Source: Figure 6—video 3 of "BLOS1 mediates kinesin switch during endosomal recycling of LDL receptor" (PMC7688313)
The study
The authors examine how the LDL receptor is carried by recycling endosomes along microtubules in liver cells, and what kinesin motors do in this transport. They use mouse hepatocytes and the human liver line Hep G2, with motors overexpressed, mutated or knocked down.

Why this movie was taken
To compare tubules labelled by one motor, KIF13A (kinesin-3), with and without KIF3A, a subunit of another motor, kinesin-2. Live Hep G2 cells express KIF13A-GFP (green), which labels tubular structures. Left panel: control cell; right panel: cell with stable shRNA knockdown of KIF3A (KIF3A-KD). Confocal imaging, one image per second for 120 s; the printed clock is min:s. The first part shows wider views (scale bars 10 µm); the latter part shows magnified boxed regions (scale bars 5 µm). Filled (control) and open (knockdown) arrowheads mark tubule tips chosen by the authors. A yellow line is drawn in each panel; the caption does not define it, but it is probably the cell edge.

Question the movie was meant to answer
How do KIF13A-positive tubules and their tips behave over time, and does this differ between control and KIF3A-knockdown cells?

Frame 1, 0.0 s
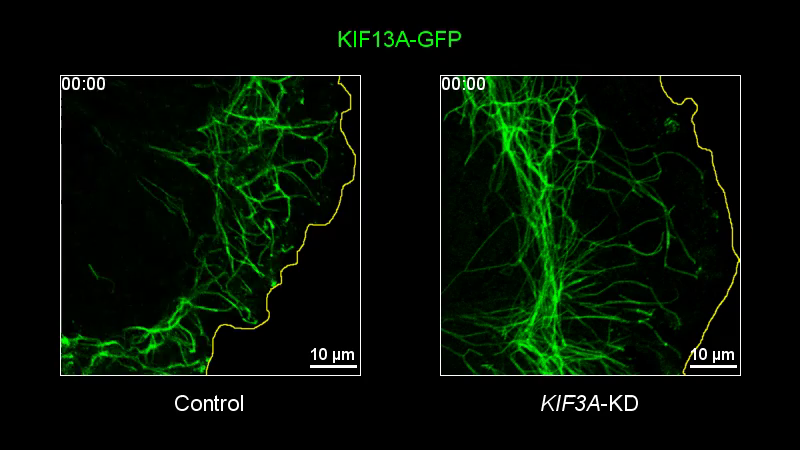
Recycling endosomes are drawn out into long membrane tubules when kinesins bound to them walk along microtubules, whose plus ends in most cells of this kind lie largely toward the periphery. KIF13A, a kinesin-3, is known from other work to pull such tubules from recycling endosomes, which return receptors such as the LDL receptor to the surface. KIF13A-GFP marks the membranes carrying this motor, and its overexpression probably favours tubulation. The experiment asks whether kinesin-2, which needs its KIF3A subunit, also shapes these tubules: it could share the pulling, steer tips between tracks, or oppose KIF13A.

Both cells already hold an extensive tubule network, so KIF13A can still bind and elongate membrane when KIF3A is depleted. The control cell has mostly short, curved, crossing tubules crowded into the peripheral cytoplasm, several ending within a few micrometres of the probable cell edge; its interior, likely including the nuclear region, is nearly empty. The knockdown cell has a dense inner bundle from which long, smooth tubules fan outward, some over 20 µm, with many tips stopping well short of the edge. This may reflect altered pulling or fission, different microtubule layout, or simply cell-to-cell variation; one still frame cannot separate these or show tip movement.

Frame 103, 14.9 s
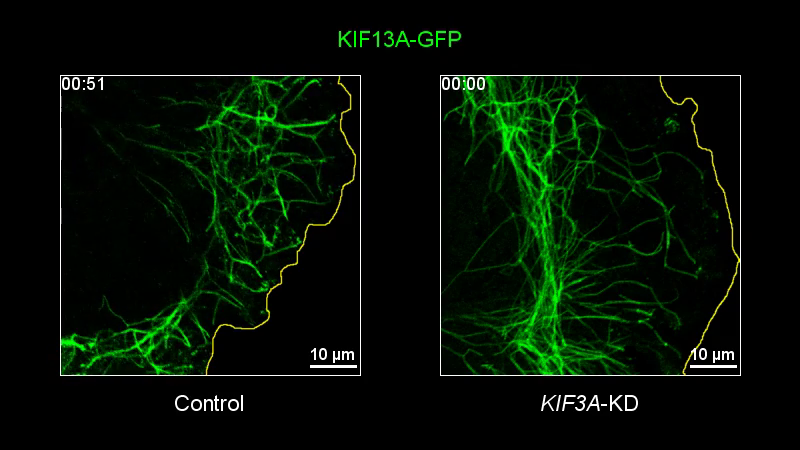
The control cell's tubules are remodelled continuously, while the network as a whole keeps its position near the edge, so growth, retraction and sliding seem roughly balanced over these 51 s. Only the control clock advances; the knockdown panel is held at 00:00, so it says nothing about dynamics yet.

A lone tubule in the sparse interior stretches toward the peripheral network, its leading tip advancing about 7 µm in the first 35 s (roughly 0.2 µm/s). The tip then slips sideways, and by 00:50 it meets the end of a tubule that has grown out of the lower bundle toward it. They may have docked or fused, although simple contact would look the same. Plus-end-directed motors at the tip probably pulled the membrane along a microtubule; the rear end followed more slowly and folded back into a sharp kink. A second interior tubule is wavy at first, then straightens and runs 5-6 µm toward the network between 00:30 and 00:51 (near 0.3 µm/s), while its neighbour's tip slips back 2-3 µm.

Nearer the edge, tubules change branches and curvature within seconds, consistent with switching between tracks. Bending of the microtubules themselves, or tubules leaving the focal plane, could contribute.

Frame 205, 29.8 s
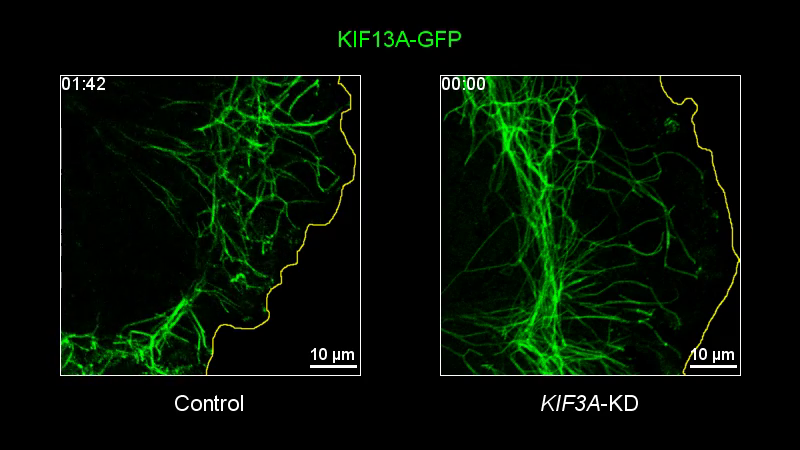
The control cell keeps its network in place while individual tubules grow, buckle and break, so the steady state rests on constant turnover. The clearest event is a fission: the lone interior tubule, still joined to the lower network, breaks at its kink between 00:57 and 00:58. A short outer piece is left free and soon fades, while the attached arm, about 8 µm long, shortens into the network and is gone by 01:02. It loses 2-3 µm in the first second and then about 1.3 µm each second, several times faster than tips here extend. That fits membrane tension released by the break, though motors hauling the arm in could contribute.

Another fine interior tubule creeps toward the peripheral network, its tip gaining about 2 µm in 25 s (near 0.1 µm/s), slower than its own earlier run. It then turns into a faint, broken line, through fission or leaving the focal plane.

Near the edge, a tubule several micrometres long folds into a compact hook and persists, probably because it lost tension or was pushed against a barrier. Meanwhile, the thick lower bundle splays into separate tubules, some reaching toward the edge, consistent with motors pulling membranes along diverging microtubules.

The knockdown panel is still held at its first image, so dynamics cannot yet be compared.

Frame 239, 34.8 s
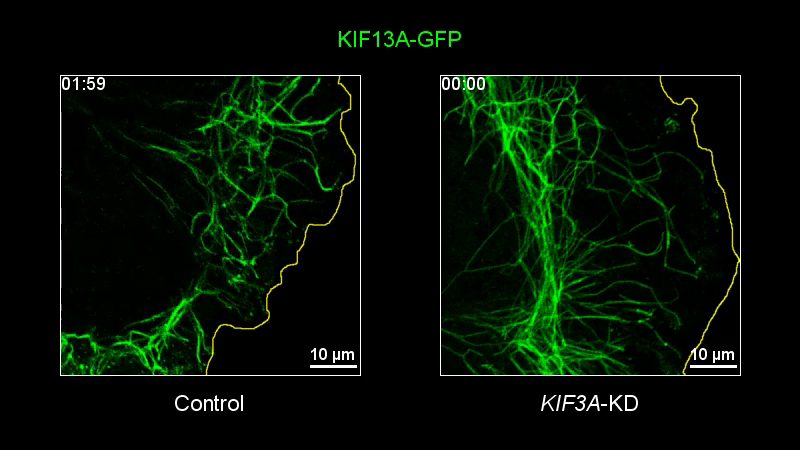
The control cell finishes its two-minute recording with the network still held near the edge, while individual tubules keep changing shape over these 17 s. At the network's inner margin, two tubules curve together into a small loop by 01:46, which opens at its lower end in the last few seconds as one limb fades. Just above it, a side branch grows about 4 µm in 15 s (near 0.3 µm/s) into the sparse interior, curving as it goes, so some tracks evidently lead away from the edge.

Close to the cell edge, a hooked tubule and a neighbour touch tip to tip and close a loop. After 01:46 the neighbour withdraws nearly 4 µm in about 3 s, leaving the hook in place and brighter. That speed, over 1 µm/s, is like that of the severed interior arm and fits tension released when a tip lets go. The hook has probably met the cortex or followed a microtubule that curves along the margin. The older compact hook near the edge loosens or leaves focus in the last few seconds.

In the interior, fine tubules again appear as long, thin lines pointing toward the network. That makes loss of focus a likelier explanation than fission for the earlier broken line.

The knockdown cell has still not been played, so dynamics cannot be compared.

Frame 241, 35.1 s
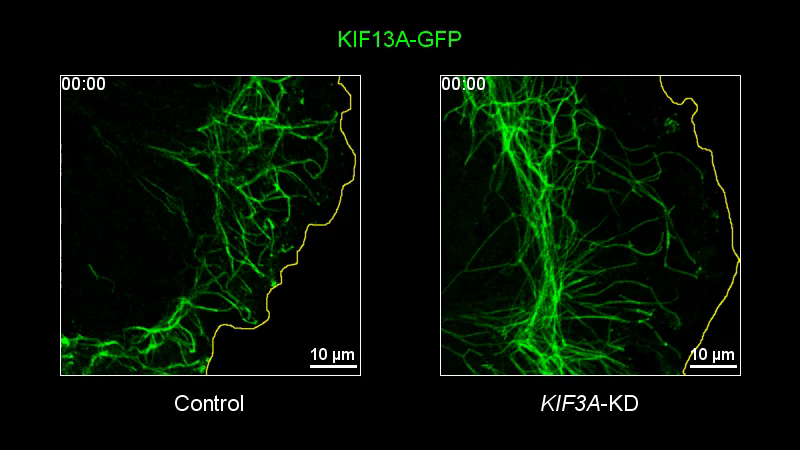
No new biology happens here: the control recording has returned to 00:00, so the apparent sudden rearrangement is two minutes of remodelling run backwards. The knockdown cell is still held at its first image.

Setting the control's start beside its end shows what lasts. The network's territory near the edge, its sparse interior and the thick lower bundle all persist, while most individual tubules differ in course. At the start, long tubules enter one peripheral lobe and hook just inside the edge; by 01:59 that lobe holds mainly faint strands and puncta. From the lower bundle, a curved tubule near the margin has given way to straighter ones reaching toward the edge.

A pair of fine interior tubules follows nearly the same course at both times, probably along longer-lived microtubules, while the lone interior tubule present at the start is absent from its original place by the end. The tracks may thus outlast the membranes they guide, though microtubules are not labelled here.

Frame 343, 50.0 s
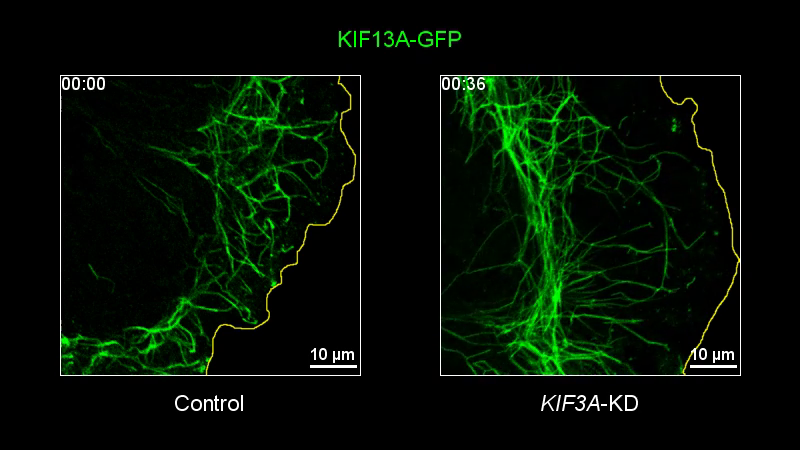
The KIF3A-depleted cell finally plays, and its tubules clearly move: over 36 s they extend, bend and retract while the dense inner bundle and its outward fan stay in place. KIF13A, or another remaining motor, can therefore still drive tubule movement when kinesin-2 is depleted.

That movement includes a run to the edge. Low in the fan, a tubule with a folded end sends a new tip about 4 µm outward between 00:16 and 00:22 (0.6-0.7 µm/s), until it reaches a KIF13A-positive patch at the probable edge. By 00:24 the tubule has broken behind this stretch, leaving a free piece nearly 5 µm long at the edge; the new ends on both sides stay visible, so this is probably fission. Normal KIF3A levels are thus not strictly needed to reach the edge, but the connection lasted only seconds.

A long outer tubule runs roughly parallel to the edge. Its bent side arm shortens and fades by about 00:25, while its straight tip barely moves until 00:27 and then gains about 2 µm by 00:35 (near 0.3 µm/s), where it meets a neighbour. The pause and run fit a tip waiting for motors to engage a track again. Another tubule kinks and turns its tip toward the edge, probably by switching microtubules.

Most other tips still stop several micrometres short. Immobility does not explain this, but microtubule layout could. The control is held at 00:00.

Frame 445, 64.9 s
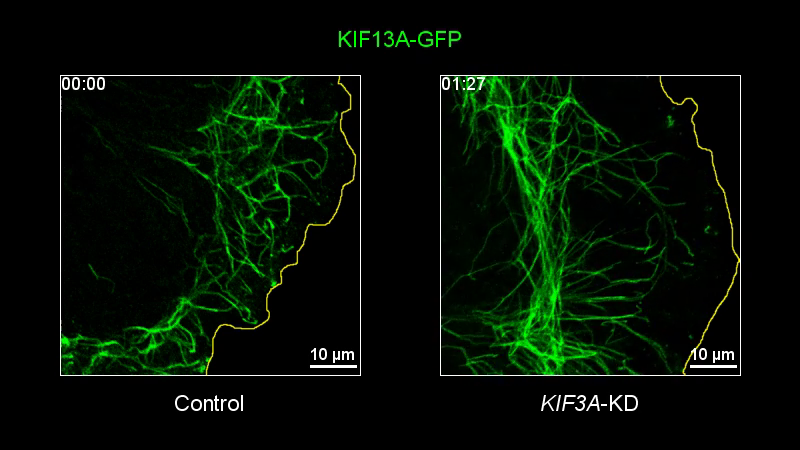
The knockdown cell's tubules keep exploring, and where their tips turn hints at an underlying track layout. Over these 51 s, several tubules fanning from the inner bundle reach the line of the long outer tubule, then bend and follow that arc instead of continuing to the edge; by 01:10 two have curved ends lying along it. Microtubules running parallel to the edge probably capture these tips, which would help explain why many remain about 10-15 µm short of it. In Kif3a-depleted MDCK cells, microtubules near the leading edge do grow parallel to it rather than into it (PMC3641035), so KIF3A loss could cause such a layout, though no microtubules are labelled here.

Beyond the arc, one tubule's arm extends to 3-4 µm from the edge by 00:45, then shortens while a new branch grows from its elbow. Around 01:10 the outer remnant separates and stays nearby as a free piece, so fission removes the membrane that had come closest in this part of the cell.

Around 01:01-01:19, some tubules form step-like bends or short bridges between neighbouring parallel tubules, as expected if tips hop between tracks; kinesin-2 at full levels is therefore probably not essential for switching. By 01:27 the long outer tubule is faint and patchy, yet other tubule ends still lie along its course. The bundle persists; the control remains held.

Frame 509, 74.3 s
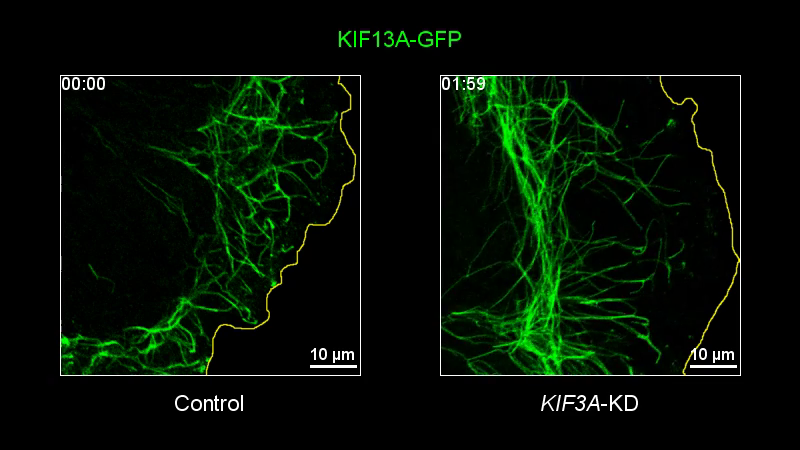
The KIF3A-depleted cell finishes its two minutes with the inner bundle and fan intact and the tips still active, so the balance of extension and retraction holds here too. A straight tubule low in the fan keeps its tip in place, about 11 µm from the edge, while the bright, thick part of the tubule spreads outward over its last 2-3 µm by about 01:36. A second tubule is probably sliding along the same track and stopping at the same point. By 01:59 the end has curled into a tight hook, and neighbouring tubules end at a similar distance from the bundle.

The lowest long tubule behaves differently. It runs out of the imaged field within 2-3 µm of the probable edge and stays there until about 01:52, then draws back to about 5 µm and bends. Deep reach is therefore possible in this cell, but along few paths.

The long outer tubule has largely gone, leaving short pieces near its former course, which suggests fission, though loss of focus remains possible. Tips still stall or turn near that line, so the barrier is not the tubule itself. Tips may instead follow microtubules running across their path, but the hook and stalls fit microtubules that end there equally well. The control is still held at 00:00.

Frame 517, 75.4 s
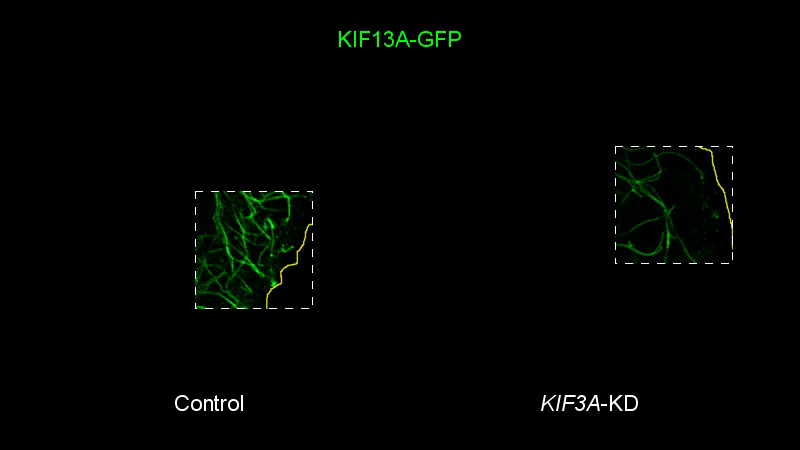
No new biology happens here: both recordings have returned to 00:00 and the view narrows to a 25 µm peripheral region in each cell, so the knockdown cell's sudden change is two minutes of remodelling run backwards.

Setting the knockdown cell's end beside its start shows the inner bundle and fan persisting while most individual tubules differ in course. In the outer fan, several tubules cross within about 2 µm of the same place at both times, perhaps where long-lived microtubules intersect, though chance crossing is possible.

At the start, one thin tubule arches to within about 3 µm of the probable edge; at 01:59 only puncta and faint signal remain there. Together with the low fan tubule that reached the edge, this shows that the 10-15 µm gap is not a fixed limit and weakens the idea that all tracks end there. The chosen knockdown region leaves that low tubule out. In the control region, tubule ends also lie within a few micrometres of the edge, but are more numerous, so tip frequency near the edge may differ.

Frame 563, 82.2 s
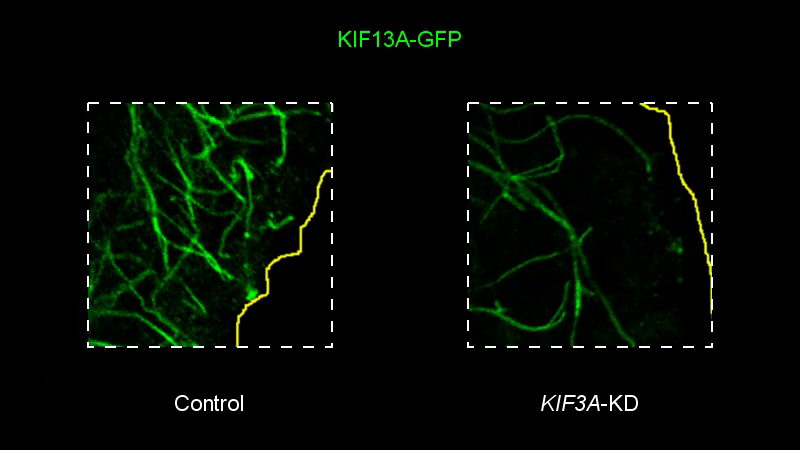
Neither cell advances here: both peripheral regions are held at their first image and only enlarged, so nothing new can be said about tip motion, but the starting arrangement is clearer.

In the control, a hooked tubule continues as a thin, beaded strand toward a bright KIF13A spot right at the probable cell edge. Motor-bearing membrane has probably collected there where microtubules end, although the spot could be a separate endosome. Short free pieces lie nearby, perhaps from fission.

In the knockdown region, thicker tubules meet at a few junctions, and one low tubule curves back on itself instead of heading outward. Beyond them, a zone up to about 13 µm wide holds little except the thin arching tubule, which ends in beads about 3 µm from the edge, and scattered puncta. KIF13A-positive membrane therefore can reach the outer cytoplasm without normal KIF3A levels, but in this region it does so sparsely.

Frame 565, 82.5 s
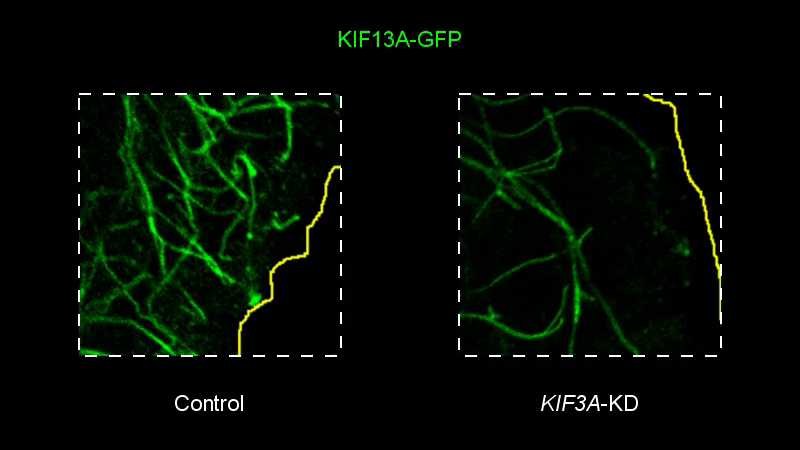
Neither cell advances here: both regions are still at their first image and are only being enlarged, so every apparent lengthening or shift of a tubule is magnification, and tip behaviour still cannot be compared.

The larger view does refine the control's starting state. One thick tubule heading toward the edge opens into a narrow eye just before its tip, so it is probably two KIF13A-positive tubules running side by side, perhaps on the same or neighbouring microtubules, or a single tubule folded back on itself. A nearby tubule ends in a short foot turned sharply aside, as might happen if its tip had moved onto a crossing track. Both readings are guesses from a still image and need the motion to test them.

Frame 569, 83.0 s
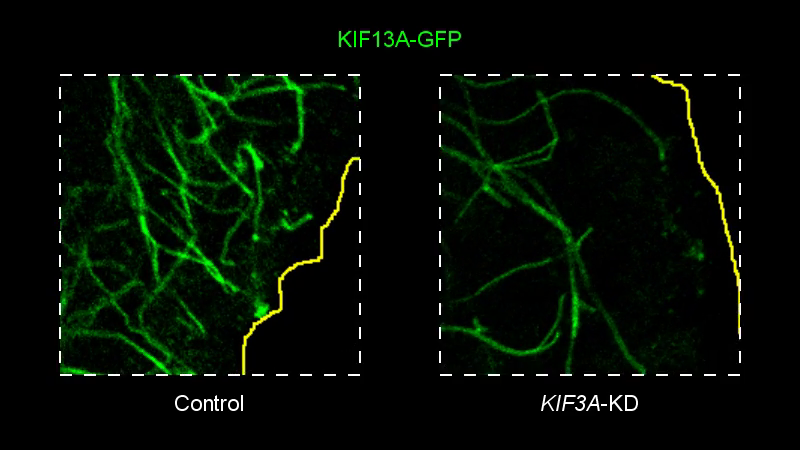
Neither cell advances here: both regions are still the first image being enlarged, so the tubules have not grown or moved and tip behaviour still cannot be compared.

The larger view does show that KIF13A is unevenly spread along the control's hooked tubule. The tubule swells at its bend, thins into a strand, and has a bright spot partway toward the edge, beyond which only faint beads continue. The swelling is probably slack membrane folded on itself, and the spot either a cluster of motors at the true tip or a separate endosome on the same track. If the spot is the tip, the faint beads beyond it may be pieces shed earlier, or parts of the strand out of focus.

In the knockdown region, two fine tubules leave one junction side by side and converge on a sharply bent tubule, consistent with neighbouring tracks bringing membranes together. Motion is needed to test these guesses.

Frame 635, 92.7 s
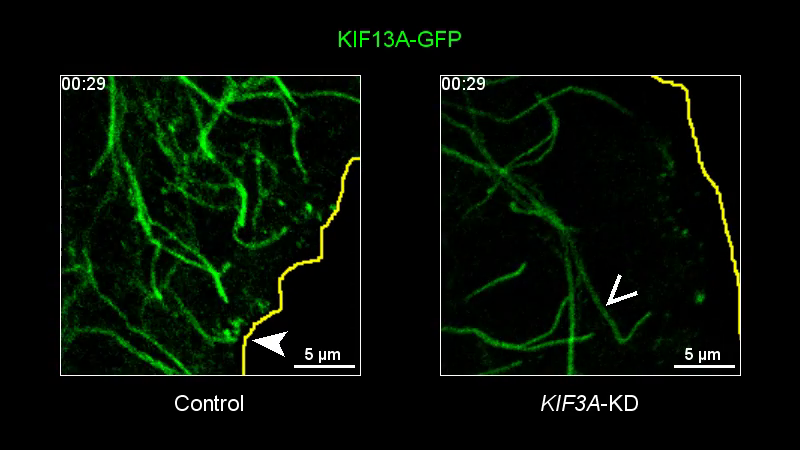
Both regions finally play, and over 29 s KIF13A tubules reach the edge in the control while the knockdown's outermost tubule pulls back and breaks. The control tubule marked by the filled arrowhead gains about 2.5 µm by 00:24 (near 0.1 µm/s), coming within 1 µm of the edge with its end curving along it, as if its motors had reached the end of a track or the cortex. The bright spot at the edge breaks up and slides along the margin toward this tip, so it was probably a separate endosome rather than the hooked tubule's end.

The sharply turned foot lengthens by nearly 5 µm before stalling, supporting a crossing track, and the "eye" opens into two converging tubules, supporting the paired-tubule reading.

In the knockdown, the long oblique tubule's lower end folds into a hook several micrometres short of the edge, perhaps switching tracks. The arching tubule first loses 2-3 µm within about 2 s after 00:14, a fast retraction. At 00:20 a further outer piece about 2 µm long separates, leaving a gap, drifts about 1 µm outward and fades among puncta. Stump and piece are visible on either side of the gap, so this is probably fission.

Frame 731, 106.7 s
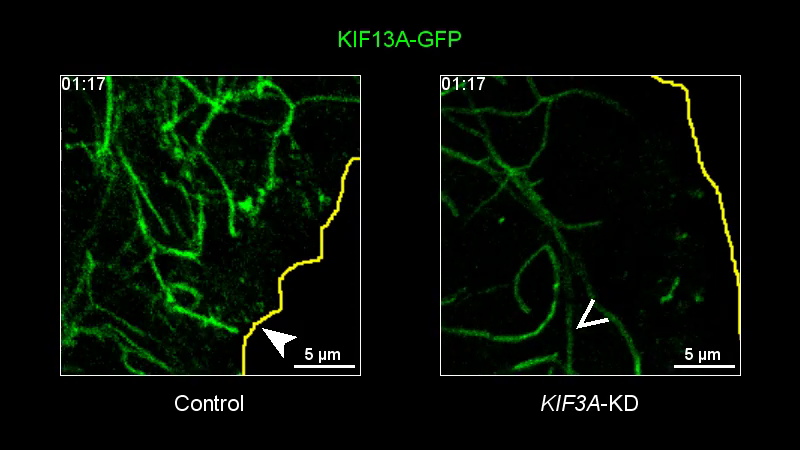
Control tips here take turns at the edge, while this knockdown region's one deep probe is cut off. The tubule with the lengthened foot first slips back about 2 µm, then runs about 4.5 µm between 00:40 and 00:48 (near 0.6 µm/s). It stays about 1 µm from the edge through 01:00 and then retracts 5-6 µm by 01:13 (near 0.5 µm/s). The withdrawing end bends and folds instead of staying straight, so dynein pulling or gathering slack fits at least as well as recoil under tension. At the lower marked site, the first tip falls back about 2 µm by 00:30, a neighbouring tubule occupies the place from about 00:35 to 00:48, and the first tip returns as the neighbour withdraws by 00:51. A loop then forms behind it, probably slack membrane.

In the knockdown, the hooked end of the oblique tubule turns out to be a growing tip: it extends 5-6 µm toward the edge by 00:45, halts 3-4 µm short, then shortens after 00:53. From 00:57 a new branch grows from its elbow, and around 01:10 the last 2 µm of the arm separates as a free piece, so fission is probable. Another tubule climbs beside the trunk and curls back inward. Without normal KIF3A, tips thus still move at similar speeds; reaching and holding the edge is what seems weaker in this region, though this is one region of one cell each.

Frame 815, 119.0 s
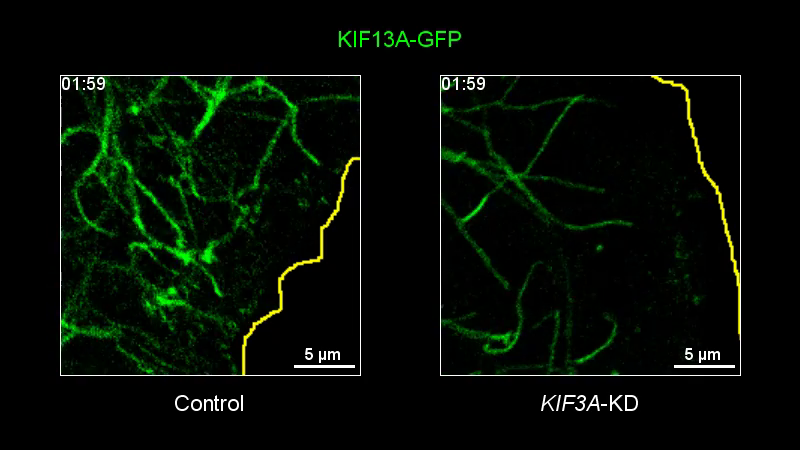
Control tubules keep supplying tips to the same stretch of edge, so the membrane there is maintained by turnover. The lower marked tip slips back about 1 µm by 01:24, returns by 01:31 with its end turning along the margin, then fades. Meanwhile a tubule from the neighbouring junction extends about 5 µm (about 0.2 µm/s) and reaches almost the same place by 01:45, probably along converging microtubules, then shortens again by 01:59. Higher up, a second marked tip grows about 5 µm from a branch point to within roughly 2 µm of the edge.

Knockdown tips also advance, but stop further back. The upper marked tubule straightens as its tip slides along the older arch, as if following the same track, and stalls about 6 µm from the edge, near the arch's fading stump at 4-5 µm. A side branch gains about 2 µm and ends about 7 µm short. The middle of the oblique tubule fades by 01:48, leaving its outer end as a free piece about 8 µm from the edge. In these regions kinesin-2 thus seems more important for sustained peripheral delivery than for tip motility. However, its loss may instead have altered the tracks, another knockdown tubule did reach the edge briefly, and one cell per condition cannot settle this.

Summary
Motors pull KIF13A-positive recycling endosome membranes into tubules along microtubules, and membrane tension, fission and perhaps opposing motors shorten them again. In the control cell, the peripheral network keeps its territory for two minutes (0-35 s of the movie) while individual tubules extend, hook, loop, break and retract. The KIF3A-depleted cell (about 35-75 s) likewise keeps its dense inner bundle and outward fan, with moving tips; one low fan tubule runs about 4 µm to the probable edge at 00:16-00:22 (0.6-0.7 µm/s) and breaks by 00:24.

In the magnified regions (clock times), one control tip runs about 4.5 µm at 00:40-00:48, stays about 1 µm from the probable edge through 01:00, then retracts 5-6 µm by 01:13. Other tubules take turns at the lower part of the edge until about 01:45. In the knockdown, the arching tubule pulls back after 00:14 and sheds a piece at 00:20. An oblique tubule's arm advances 5-6 µm by 00:45, halts 3-4 µm short, and loses its outer end around 01:10. By 01:59 the remaining ends lie about 4-8 µm from the edge.

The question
The movie answers this partly. In both cells, tubules are dynamic: tips extend, pause, turn and retract at broadly similar speeds. They differ in where tips end up. In the magnified regions, some control tubule stays within about 2 µm of the probable edge throughout, while the nearest knockdown tubule lies about 2-3 µm away at first and 4-6 µm away later. This is not absolute: outside the magnified region, one knockdown tubule reached the edge briefly and later lay 2-3 µm from it until about 01:52. KIF3A therefore seems less necessary for tip movement, or for reaching the edge at all, than for sustained delivery there. One cell per condition, different cell shapes, chosen regions and unlabelled microtubules prevent separating a motor effect from altered tracks or cell variation.

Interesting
1. Several knockdown tubules bend along a shared arc 10-15 µm inside the edge (wide view, 00:36-01:27). Microtubules there may run parallel to the edge or end early; in Kif3a-depleted MDCK cells, microtubules near the leading edge grow parallel to it (PMC3641035). Confidence is moderate for the turning, low for the cause. Labelling microtubules and their growing ends, with KIF3A rescue, would test it.

2. Tubules shorten at two speeds. A control interior tubule that broke at 00:57-00:58 shortened at 1.3-2.6 µm/s, and a neighbour of a hooked tubule withdrew at over 1 µm/s, whereas the control tip in the magnified view retracted at about 0.5 µm/s while bending. The fast events fit released tension and the slow one could be dynein pulling, but this is a guess from three events. Confidence in the speeds is good, in the mechanism low. Acute dynein inhibition, or cutting tubules with a laser, could separate these.

3. Some courses and crossing places persist while individual tubules are replaced: a pair of control interior tubules and a knockdown crossing region at 00:00 and 01:59. Long-lived microtubules may guide successive tubules; in another recording from this study with labelled microtubules, the network kept nearly the same layout for over a minute. Confidence is moderate at best, since chance crossing is possible. Imaging tubules and microtubules together, or depolymerising dynamic microtubules selectively, would help.

